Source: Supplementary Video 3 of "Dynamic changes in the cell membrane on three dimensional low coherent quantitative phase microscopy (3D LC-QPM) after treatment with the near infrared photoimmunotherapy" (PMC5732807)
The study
The authors treat cultured cells with near infrared photoimmunotherapy (NIR-PIT), in which an antibody carrying the photoabsorber IR700 binds the cell surface and is activated by near infrared light. They follow cell shape and volume in two adherent cell types.

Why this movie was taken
It is a side view of a HER2-expressing 3T3/Her fibroblast on a coated glass slide, incubated for 6 h with trastuzumab-IR700. The three videos cover light exposures of 48, 64 and 76 s; this one is probably 76 s. Imaging is label-free: 3D LC-QPM records light reflected from the cell by low-coherence interference, in depth slices rendered in 3D. Green is a display colour, not a fluorescent marker. Single panel, slide surface at the bottom; scale bar 20 µm. No clock is printed and the frame interval is not given.

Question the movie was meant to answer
Does the cell's shape or size change with the treatment, and if so how, when and where on the cell?

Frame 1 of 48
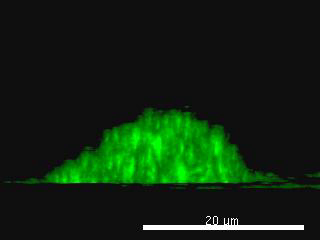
The 3T3/Her fibroblast is adhered and spread in the ordinary way: a body about 9 µm tall (if the depth scale matches the bar) slopes over a base of roughly 26 µm into thin margins along the slide. In fibroblasts generally, integrin adhesions and actomyosin tension hold this flattened form, while the intact plasma membrane and ion pumps keep volume steady against the osmotic pull of trapped proteins and other impermeant solutes.

This cell overexpresses HER2, so after 6 h trastuzumab-IR700 should coat its surface, with some probably internalised; the label-free image cannot show the conjugate. Near infrared light activates IR700. Other work suggests that the dye then loses its water-soluble side chains and the antibody-antigen complexes deform or aggregate, stressing the membrane until it leaks, with reactive oxygen possibly contributing. Ions and water would then enter, and the cell would swell and bleb. The movie tests whether, when and where that happens.

For now the cell shows no clear sign of damage: its upper surface carries no rounded blebs, its edges remain spread, and reflective structure fills the body, probably from organelles and internal membranes. The vertical streaking and stepped outline reflect depth sampling, so fine surface ruffles cannot be judged. This is the baseline, presumably before appreciable photodamage.

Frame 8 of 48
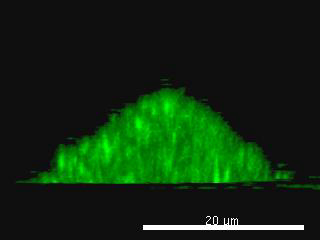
The fibroblast has swollen upward while staying attached, and it did so while out of sight. Its apex stays between 9 and 10 µm through frame 4. Frames 5 to 7 then carry no cell image at all, and in frame 8 the apex stands near 12 µm. That gap is probably the light exposure: in the study's other two movies the image also fails for two or three frames after a short baseline, and the cell is taller afterwards. On this reading the swelling happened during or just after the light.

The base does not narrow and the flanks fill out into steeper shoulders, so the side profile grows by roughly 30%. Contraction or detachment would usually draw the margins in, so net water entry is likelier; retraction along the viewing direction could still add height unseen. In related work the same kind of treated cell took up labelled water after light, and dextran that blocked water influx prevented the swelling (PMC5354669). Probably the photoactivated conjugate has made this membrane leaky to ions, and water follows because proteins stay trapped inside.

The lower core is dimmer and more even than before, as expected if its contents are diluted. No rounded bleb is clear, but what the surface did during the gap is unknown.

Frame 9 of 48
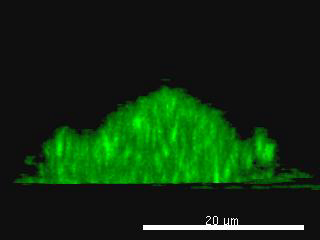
The fibroblast has moved from broad swelling to local bulging at its margins, probably the first blebs in view. Over this one frame step the apex stays near 12 µm, while the low shoulders on both flanks rise from roughly 4-5 µm to about 7 µm and push outward by 1 µm or so. The main body does not sink between them, so these lobes look like added volume rather than material drawn from the dome.

Probably internal pressure from water entry now exceeds what holds the membrane to the actin cortex there, and fluid balloons the freed membrane. The conjugate may also weaken that hold, since other work proposes that light-driven clumping of HER2 complexes disrupts the cortical actin attached to them (PMC13306961). A different order is possible. The study's caption says its 64 s and 76 s cells ruptured without earlier blebs, the 76 s cell by the end of exposure. If this is the 76 s cell, these lobes follow a rupture, and soft membrane or escaping cytoplasm would fit as well as pressure.

The knob on one flank overhangs a dim gap, as a bleb bulging over the attached edge would. The base stays spread, arguing against rounding by contraction, although actomyosin squeezing could still help.

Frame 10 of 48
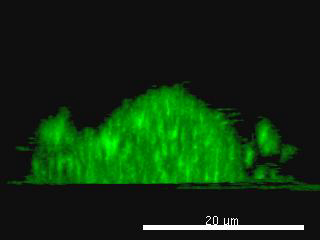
The fibroblast's marginal blebs keep inflating, which supports the earlier reading of local ballooning. In one frame step the lobe on one flank rises from about 7 to 9.5 µm and pushes outward by roughly 1 µm, while the knob on the opposite flank lifts to about 8 µm and a smaller lobe appears beyond it. The main dome stays near 12 µm and looks slightly fuller on one shoulder, so the cell is probably still gaining volume, now fastest at its edges.

The larger lobe has a strongly reflective cap over a dimmer, patchier zone, as expected if watery fluid lifts membrane from the cortex. The opposite knob now appears cut off from the body, but I doubt it has been shed: steep bleb walls and dilute contents return little light, so only its cap may show. A neck outside this view could also connect it.

Beneath this knob the reflective flank ends about 3 µm nearer the body than one step earlier, leaving small patches on the slide. The margin there has probably become dilute as the knob lifted, or has partly let go. The opposite margin stays spread, so adhesions probably still hold most of the cell.

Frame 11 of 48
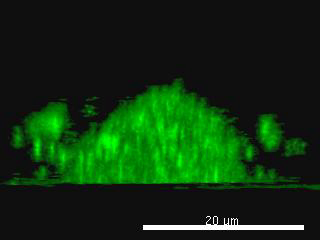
The fibroblast's blebs are still expanding, and their interiors are probably becoming more dilute. The larger marginal lobe rises by less than 1 µm, to about 10 µm, but pushes outward by another 1 µm or so, and a small rounded piece appears beyond it. On the opposite flank, the outermost lobe also moves out by about 1 µm.

Beneath the larger lobe, the reflective material that joined it to the slide has mostly gone, leaving a few strands under its cap. This flank now resembles the opposite one, which supports a bleb whose watery interior and steep walls return little light, rather than shedding. A faint patch above the adjoining shoulder may be another bleb's cap.

The strongly reflective base shortens from about 27 to 24 µm, this time on the larger lobe's side: that margin too may have lost contents or partly pulled in. The dome's crest rises slightly, from about 12 to 13 µm, while its flanks barely change. Its organelle-rich core is therefore probably not draining into the blebs, and the body may still be taking up a little water.

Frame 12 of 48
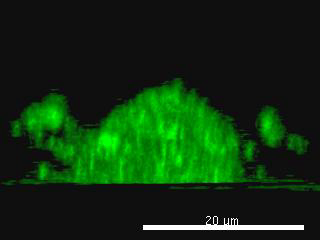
The fibroblast's marginal blebs are still lifting and enlarging, and the larger one now shows a link to the body. Its cap rises from about 10 to 11 µm while barely moving outward, and a slanting band of reflective material joins it to the flank above a dark gap over the slide. This supports a bleb still fed through a neck, and weakens shedding on that side. The opposite knob also rises by about 1 µm and elongates, but its link remains unseen.

Both blebs swell upward faster than sideways, probably because pressure expands free membrane while the underside stays anchored. The dome's apex holds near 13 µm and both shoulders keep their height to within about 0.3 µm, so the body is not visibly emptying into the blebs; water entry remains the likelier source of their volume.

The faint patch I suggested was another bleb's cap has disappeared, so that reading is doubtful.

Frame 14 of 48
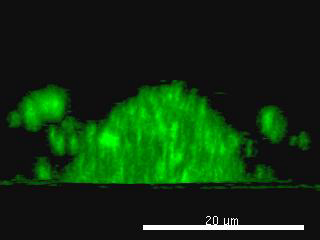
The fibroblast's larger bleb is rounding up while growth slows in both blebs, probably because membrane tension rises as trapped fluid fills them. The larger bleb gains about 0.8 µm in height in the first step and only 0.2 µm or so in the second. Its cap reaches about 12 µm, within 1 µm of the dome's apex, and its two-lobed top merges into one smoother curve. The opposite bleb becomes rounder with hardly any rise, so its inflation has slowed or stopped, at least in this view.

The band linking the larger bleb to the body breaks into short strands, leaving a thin dark gap beneath the cap. The neck could be thinning, tilting out of view or filling with dilute fluid; shedding is not shown, since the bleb stays beside its flank.

The dome's apex and both shoulders change by no more than about 0.3 µm, so the body is not visibly passing fluid to the blebs. A small patch of margin remains on the slide, suggesting adhesions still hold.

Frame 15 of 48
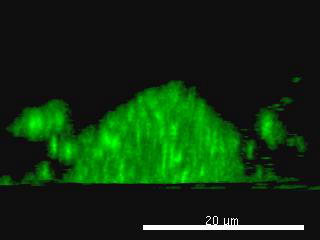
The fibroblast's larger bleb stops rising and sags, so inflation has reversed there, at least for now. Its top drops from about 12 to 10.5 µm, its outer part falls by about 2 µm and its underside by 1-2 µm, while its outer edge stays put. Mostly the whole bleb has lowered, with only slight flattening. It has probably lost some internal pressure, through a leak or backflow into the body, or tilted on a soft neck. Cortex-driven retraction is less likely, since that would usually pull the outer edge inward.

The smaller outer lobe now joins the bleb as a taper, and its two-lobed top has returned, so the rounding I described did not last. The cap again meets the strands on the flank, which favours a bleb still tethered over one being shed.

The opposite bleb also sinks, by about 0.3 µm, with faint flecks above it that are too weak to identify. The dome's apex and base hardly change, so the body itself is not visibly collapsing.

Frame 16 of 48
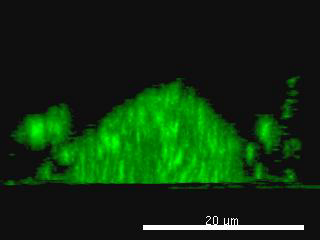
The fibroblast's larger bleb sinks for a second frame step, so its loss of height now looks sustained. Both lobes drop by about 0.75 µm and the underside by about 1 µm, while the outer tip draws in by only 0.5 µm or so. A bleb collapsing by leakage should shrink, but this one mostly keeps its size and moves down as a whole, so a soft tether giving way, or contents settling inside a bleb whose wall is unseen, seems likelier. It still meets the flank through a short reflective patch.

On the opposite side, the knob also drops by almost 1 µm. The flecks I called too weak to identify have become a broken column beyond it, from near the slide to about 13 µm. Drifting particles are the likeliest source. A similar fleck crossed the edge of view in frame 2, before any swelling, and the study's other movies show such broken lines beside their cells for a frame or two. Debris moving while depth slices are taken in turn would be drawn this way, so the column says little about this cell.

The dome's apex holds near 13 µm, so the body is not visibly draining.

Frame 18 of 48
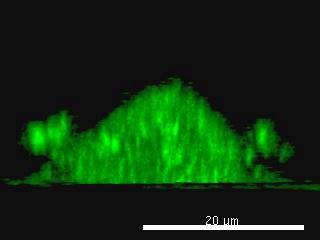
The fibroblast's larger bleb is now shrinking as well as sinking, probably as it loses pressure through backflow into the body or a leaky membrane. Its outer tip draws in by nearly 1 µm in the first step. Its outer lobe drops about 0.5 µm per step, while the inner lobe falls mainly in the second. Fluid loss now explains this better than a soft tether giving way alone.

Its link to the flank first broadens, then reflective material fills much of the gap above the slide, joining the patch of margin to the body. The bleb is therefore tethered; cytoplasm may be spreading into its neck, or a dilute neck may be condensing.

On the opposite flank, the knob sinks by over 0.5 µm and faint strands appear between it and the body. The column's upper part vanishes within one step without any matching change in the knob, as drifting debris would.

The dome's apex holds near 13 µm, so its swelling persists as the blebs subside.

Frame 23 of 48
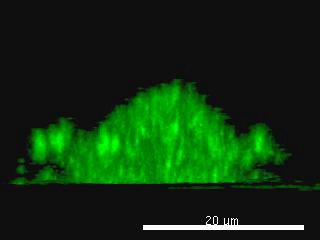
The fibroblast's blebs keep deflating, but more slowly, while its body stays swollen. The larger bleb loses about 1 µm of height over five frame steps, against 0.5-1 µm per step before. Its outer lobe draws in by about 1 µm and narrows, which fits fluid loss better than tilting alone. Pressure across the bleb wall is probably running down, through backflow or leakage; cortex rebuilding and contracting under the membrane could also draw it in, but actin is not visible here.

The opposite knob sinks by about 0.5 µm and shifts slightly toward the body, and reflective material now bridges them. This is the best evidence yet that it was never shed. By contrast, the filling I described beneath the larger bleb comes and goes, so it is not a lasting change.

The dome's apex holds near 13 µm, and a bright pair of structures inside one shoulder, probably organelles, stays in place. The body's outline shows no recovery or collapse. Water entry and loss may be roughly balanced; equally, a torn membrane would leave little osmotic gradient to drive further swelling, and a small tear need not show in this outline.

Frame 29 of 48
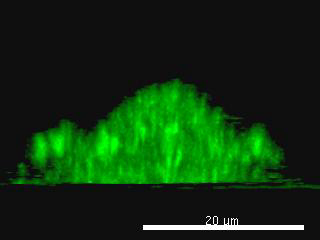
The fibroblast has settled into a swollen shape, with bleb deflation reduced to a creep. Over six frame steps the larger bleb's outer lobe lowers by about 0.5 µm, its inner lobe and the opposite knob by 0.25 µm or less, and none draws in clearly. The dome's apex holds near 13 µm. Pressure has probably evened out between body and blebs through open necks, or across a leaky membrane, leaving little force to drive fluid either way. A contracting cortex would be expected to keep pulling the blebs in, so active retraction now seems weak or absent.

The main change lies beneath the larger bleb, where reflective material fills the inner part of the gap, most clearly in the later steps. I said this filling was not lasting; here it looks more persistent, though the outer gap stays open. Organelle fragments or denser cytoplasm may be spreading into a dilute neck, or the flank may be settling outward.

The shape does not show whether the cell is stabilised or already dead.

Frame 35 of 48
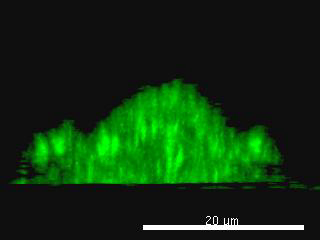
The fibroblast's body holds its swollen shape, with the apex near 13 µm and the base on the slide, while its blebs keep settling very slowly. The larger bleb's outer lobe and the opposite bleb each lower by about 0.25 µm, and the smaller bleb's outer edge creeps in by about 0.4 µm. Neither reinflates, and the cell does not rebuild its flat form, so any water movement is now slow.

Its interior is strikingly quiet. Before the gap, the core's reflective pattern changed strongly between frames (correlation 0.3-0.4 from one frame to the next, after alignment); now it barely changes (0.9 or more), and the paired structures in one shoulder and the forked structure in the core keep their places. The two other treated cells in the study quietened in the same way. In other cells, ATP depletion lowers the movement of intracellular tracers (PMC7514293), so ATP-driven motion has probably fallen here. Loss of mobile contents through a damaged membrane could also leave a fixed remnant.

The filling beneath the larger bleb advances into its outer part, where the dark space shrinks, so the bleb's underside may be settling onto the slide. A still shape alone cannot separate a living cell from a dead one, but the lost internal motion leans toward a cell that has stopped working.

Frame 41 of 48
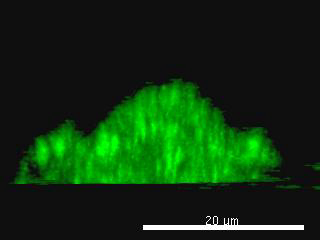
The fibroblast's body remains swollen and still, with its apex near 13 µm and the paired structures in one shoulder in place. Its core pattern stays nearly fixed between frames, so internal motion has not resumed. The slow settling of the blebs continues: the larger bleb's outer lobe lowers by roughly another 0.3 µm, while the small bleb's top and outer edge change by only about 0.1 µm, within flicker.

Beneath that smaller bleb, reflective material goes on gathering in the inner gap above the slide. Organelle fragments or cytoplasm may be mixing into a dilute neck, or the bleb's underside may be sinking. Active retraction is less likely, since the movement is slight and downward. Under the larger bleb, an outer strip now reaches the slide and encloses the gap, but it is this complete only in the latest frame, so it may not last.

Flecks appear beyond the smaller bleb for one frame, then mostly vanish while the bleb holds its shape. This fits the drifting debris I suggested for the earlier column there.

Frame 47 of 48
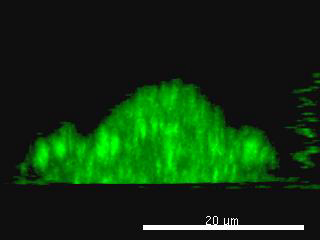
The fibroblast's body stays swollen and almost still, with no sign of recovery, renewed blebbing or collapse. Its dome keeps its apex near 13 µm, and the paired structures in one shoulder keep their places. The blebs have not quite stopped moving. The smaller bleb's outer edge ends about 0.25 µm further in, too little to judge over this interval alone, but it has crept the same way since frame 23, by nearly 1 µm in all. The larger bleb's outer lobe has lowered by about 1.5 µm over the same span. Such slow, one-way movement suggests residual fluid leaving or soft lobes settling, more than active cortical retraction. The material beneath both blebs persists, while small outer notches stay open.

A tall, broken column appears beyond the smaller bleb only in the latest frame, reaching slightly higher than the dome. The bleb does not change with it, so sudden inflation of this bleb is unlikely. Drifting debris is likeliest, as flecks have crossed there before and one appeared before the gap; a neighbouring cell's membrane is possible.

Overall, swelling came first, marginal blebs followed, and their partial deflation left the body enlarged. The quiet interior suggests lost activity, but viability remains unproven.

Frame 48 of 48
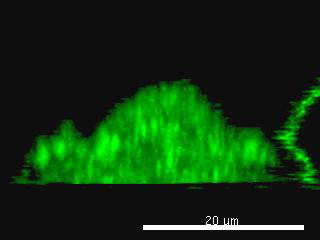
The fibroblast itself stays swollen and quiet, while a separate reflective object passes beside it, most probably floating debris or a vesicle. In one frame step the broken column beyond the smaller bleb becomes a nearly continuous, bent band reaching about 13 µm above the slide, with its bend roughly 1 µm closer to this cell. Its shape is a poor guide to what it is. The depth slices are taken one after another (about 12 s for a stack on this group's instrument, PMC5354669), so anything drifting sideways meanwhile is drawn as a slanted or bent line. In the study's movie of another treated cell, a similar line bends one way, then breaks up, within a few frames, as a drifting object would and a fixed membrane would not. A neighbouring cell's large, dilute bleb remains possible but is not shown.

The smaller bleb keeps its size and outer edge as the band nears it, so contact or pushing is not shown. The dome's apex stays near 13 µm, so the movie ends with the cell enlarged, without recovery or visible collapse.

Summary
The fibroblast starts flat, about 9 µm tall, probably held by adhesions and cortical tension while ion pumps balance the osmotic pull of trapped proteins. Photoactivated trastuzumab-IR700 probably makes its membrane leaky, so ions and water enter; the conjugate and the leak are not visible here. Times are frame numbers only.

- Frames 5-7: no cell image. This gap is probably the light exposure, since the study's other two movies also fail for two or three frames after a short baseline.
- By frame 8: the apex has risen to about 12 µm, unseen, without the margins drawing in; it reaches about 13 µm by frame 11.
- Frames 9-14: rounded lobes, probably blebs, inflate at both visible margins. The larger one reaches about 12 µm. Some look detached in frames 10-16, but later reflective links argue against shedding.
- Frames 15-23: the blebs sink and the larger one shrinks, while the dome keeps its height. Backflow, leakage or softening of their attachments could explain this.
- Frames 24-48: the body holds still at about 13 µm. The blebs creep down and inward, by about 0.5-1.5 µm in all, and material fills much of the space beneath them. The interior becomes far quieter than before the gap. The cell neither flattens again nor visibly collapses.

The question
Yes, the cell's shape changes and its side profile enlarges. The profile's area is about 30% larger in frame 8 than before the gap, about 70% larger at its peak near frame 13, and then stays about 60% larger. The apex gains roughly 40% in height in all. Blebs appear at both margins from frame 9, peak in frames 13-14 and partly deflate. The apex shows no clear bleb.

The movie answers the question partly. Shape change, order and place are clear. Increased volume is likely but not measured, because this is one side view and dilute blebs may reflect too little light to show. The change spans the probable exposure and the two companion cells also rise after theirs, which supports the treatment as the cause; no untreated cell is available here. The study's caption says the 76 s cell had burst by the end of exposure without earlier blebs. If this is that cell, the lobes followed the burst. A rupture itself is not visible in this side view.

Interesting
1. The blebs deflate while the dome stays high (frames 15-48). The body and blebs may differ in pressure, cortex or membrane leakiness. The last part is a slow one-way creep. Ordinary blebs expand in about 10-30 s and are drawn in over 1-2 min (PMC4632591), whereas these are still present at the end. I am sure of the pattern and unsure of its cause. Actin and membrane reporters, a fluorescent volume dye, and a myosin inhibitor added before light would help separate contraction from backflow or leakage.

2. The interior falls still after the gap. From frame to frame, the core's pattern matches itself poorly before the gap (correlation 0.3-0.4), then better and better (0.5 at frames 8-9, about 0.9 by frame 17, about 0.94 late). Both companion cells do the same. ATP-driven motion has probably been lost, though escape of mobile contents could contribute. I am fairly confident of the change and less so of its cause. Timed imaging with an ATP sensor and a dead-cell dye, in treated and untreated cells, would test this.

3. A bent, thin line appears beside the cell (frames 47-48). It is probably something drifting while the depth slices are taken, since similar flecks cross in frame 2, before the gap, and a companion movie shows such a line changing its bend between frames. My confidence is moderate; a neighbour's bleb is not excluded. Faster, wider-field imaging with a membrane dye would settle it.

